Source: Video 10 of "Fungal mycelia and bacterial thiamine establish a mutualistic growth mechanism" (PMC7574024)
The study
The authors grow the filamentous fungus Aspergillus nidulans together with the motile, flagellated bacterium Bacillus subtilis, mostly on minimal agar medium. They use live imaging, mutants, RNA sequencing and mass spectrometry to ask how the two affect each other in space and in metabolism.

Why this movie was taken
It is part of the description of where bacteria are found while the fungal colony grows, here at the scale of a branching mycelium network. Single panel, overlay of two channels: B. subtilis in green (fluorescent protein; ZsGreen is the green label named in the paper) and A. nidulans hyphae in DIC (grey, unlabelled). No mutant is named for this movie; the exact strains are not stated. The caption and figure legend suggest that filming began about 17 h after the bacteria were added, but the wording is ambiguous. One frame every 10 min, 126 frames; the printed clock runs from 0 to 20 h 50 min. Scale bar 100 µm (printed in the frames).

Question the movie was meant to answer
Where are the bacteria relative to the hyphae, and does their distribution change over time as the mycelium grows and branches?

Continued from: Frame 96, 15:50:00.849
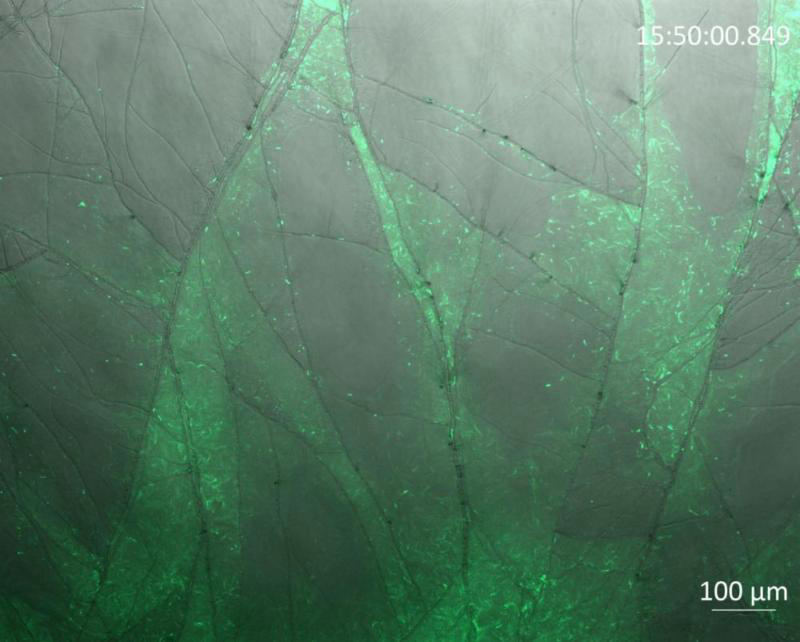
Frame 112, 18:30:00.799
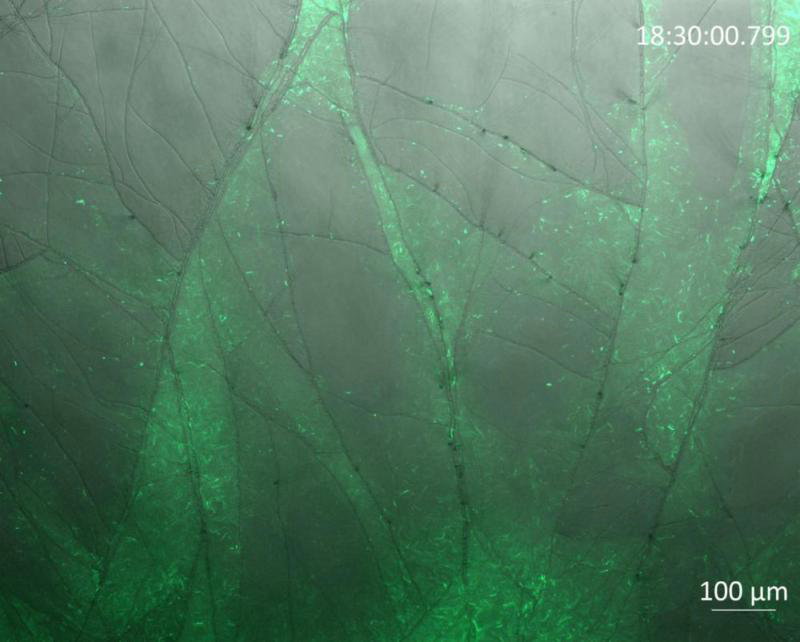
The network has settled into a nearly fixed bacterial pattern, and many *B. subtilis* cells now look sessile. In the sheet between the outlying hyphae, a short row of bright cells kept its place from 15:50 to at least 18:00, and the sheet's concave borders moved only slightly. About four in ten bright spots there, and more than half near the colony, now hold position for two hours. In other *B. subtilis* cultures, ageing cells often give up swimming for chains or matrix, and cells attached to *A. niger* hyphae lower their single-cell motility genes within 3 h (PMC7798453), but a thinning film could also strand them.

*A. nidulans* still added thin, curving branches above the upper bridge and in the far-left gap, all almost bare, as expected if little liquid is left to coat them.

The central hypha's sleeve lost about a third of its signal above bare agar while its front stayed pinned, now for almost ten hours. The outer hypha's dense pool lost only about a tenth, and the web joining the left leader and central hypha none, so uniform bleaching alone fits poorly. Lower fluorescence per cell, perhaps from nutrient depletion, or gradual cell loss remain possible.

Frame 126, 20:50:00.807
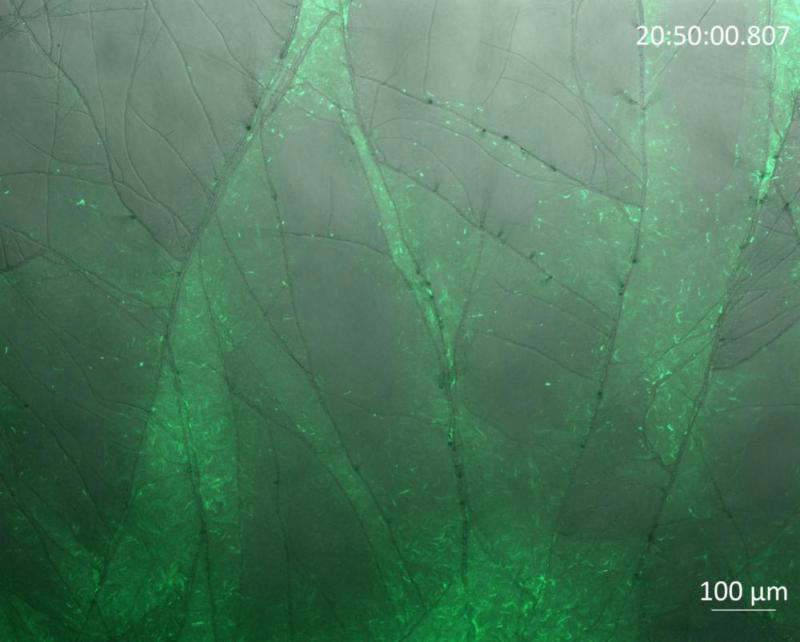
The bacterial pattern has essentially stopped changing. In the sheet between the outlying hyphae, many bright *B. subtilis* cells, including a curved cluster near the crossing branches, hold the same places throughout these 140 minutes, strengthening the case that they are sessile or stranded. Sheet borders barely move, the large pocket between the central hyphae stays mostly bare, and the central front has been pinned for about twelve hours. *A. nidulans* adds little that is clearly resolvable, and its late, thin branches remain almost bare.

Most sheets have stopped fading: judged against nearby bare agar, the older wedge and the outlying sheet keep their brightness, while the outer hypha's dense pool now loses about a quarter. Sheets look paler mainly because the diffuse signal over bare agar keeps rising and lowers their contrast. Such patchy loss still fits local changes in the cells better than bleaching alone.

Overall, bacteria stayed with the hyphae: they first tracked the advancing tips, then filled narrow gaps as films probably merged, and finally held a fixed pattern while new branches outgrew them. Liquid supply is my best explanation, but this movie does not measure it.

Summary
*Aspergillus nidulans* builds a network by tip growth and branching. *Bacillus subtilis* occupies the space along the hyphae, most likely in liquid held there by capillarity, although the liquid itself is not labelled. At 0:00, five leading hyphae carried bacterial sleeves that thinned toward the tips. Until about 7:10 the leaders grew at very roughly 1-1.5 µm per minute, with slower and faster spells between about 0.8 and 2, and bacteria stayed close behind their apices. Where branches or hyphae met (from 0:40), narrow gaps often filled within 10-30 minutes, too fast for division alone and consistent with merging films; at 1:10 a bacterial web joined two hyphae before they touched. Enclosed wedges brightened over hours, fitting accumulation plus division. From about 7:50, some dense zones dispersed as films spread, and by 11:10 the leaders' tips were beyond view. After about 13:10 thin branches kept crossing the agar almost bare, while bacterial sheets barely moved. Cells stilled gradually, most clearly nearest the colony, and by 20:50 many held fixed places. Much of the fluorescence had dimmed by 15:50, unevenly. Limited liquid is my best explanation for this uncoupling; the movie does not measure it.

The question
The movie answers where the bacteria are clearly, and the change over time largely. *B. subtilis* lies along hyphae, in branch angles and in sheets between neighbouring hyphae; open agar ahead of the network stays uncolonised (0:00, 4:30, 7:10). The distribution changes from separate sleeves (0:00) to joined sheets (4:30-11:10), then a nearly fixed pattern (13:10-20:50). Association with hyphae is not uniform: some young branches stay bare for hours, and many late ones do (11:10, 20:50). Lag behind the leaders cannot be judged once their tips leave view. At 10-minute intervals this movie alone cannot separate swimming, capillary transport and division. The study's other movies help: without the fungus, bacteria spread as one contiguous colony (Video 7), and flagella mutants stay clumped near the start while hyphae grow away bare (Video 8). Flagella therefore appear to be needed for wide dispersal, although some mutant cells do drift along a hypha (Video 5), so flow contributes.

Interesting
1. Colonisation is reversible. A bacteria-lined branch pooled its cells and emptied between 8:40 and 9:00. A breaking, draining film could explain this. The loss is clear; the cause is a guess. In artificial liquid films, thickness decides whether flow can carry non-motile cells (PMC9476585). Dye-labelled liquid, faster imaging and the flagella mutant mixed into a wild-type population would separate drainage from swimming.

2. Branches may partition bacteria. The lone central hypha's dense front stopped at one short side branch by about 8:30 and stayed there for about twelve hours, cross-hyphae bounded dense wedges, and the web formed at 9:10-9:20 kept its rear edge at side branches. Pinned liquid edges are moderately likely; adhesion or matrix could also hold cells, since dense *B. subtilis* populations on *A. niger* hyphae need matrix (PMC7798453). Changing humidity, measuring film depth and testing matrix or surfactant mutants would help.

3. Bacteria become fixed and dim late. About half of the bright spots near the colony held their places for two hours by 11:10-13:10; the outlying sheets followed later, suggesting sessile or stranded cells. Fading was uneven: some sheets lost much of their signal before 15:50 and then held, while the outer hypha's pool faded only late. Uniform bleaching therefore fits poorly, leaving lower expression or cell loss. A diffuse signal that rose over bare agar also lowers contrast late, and its source is unknown. I am fairly sure of the immobility at this frame rate, but unsure of the physiology. Fast bursts, motility and matrix reporters, viability dyes and a low-exposure control would test it.

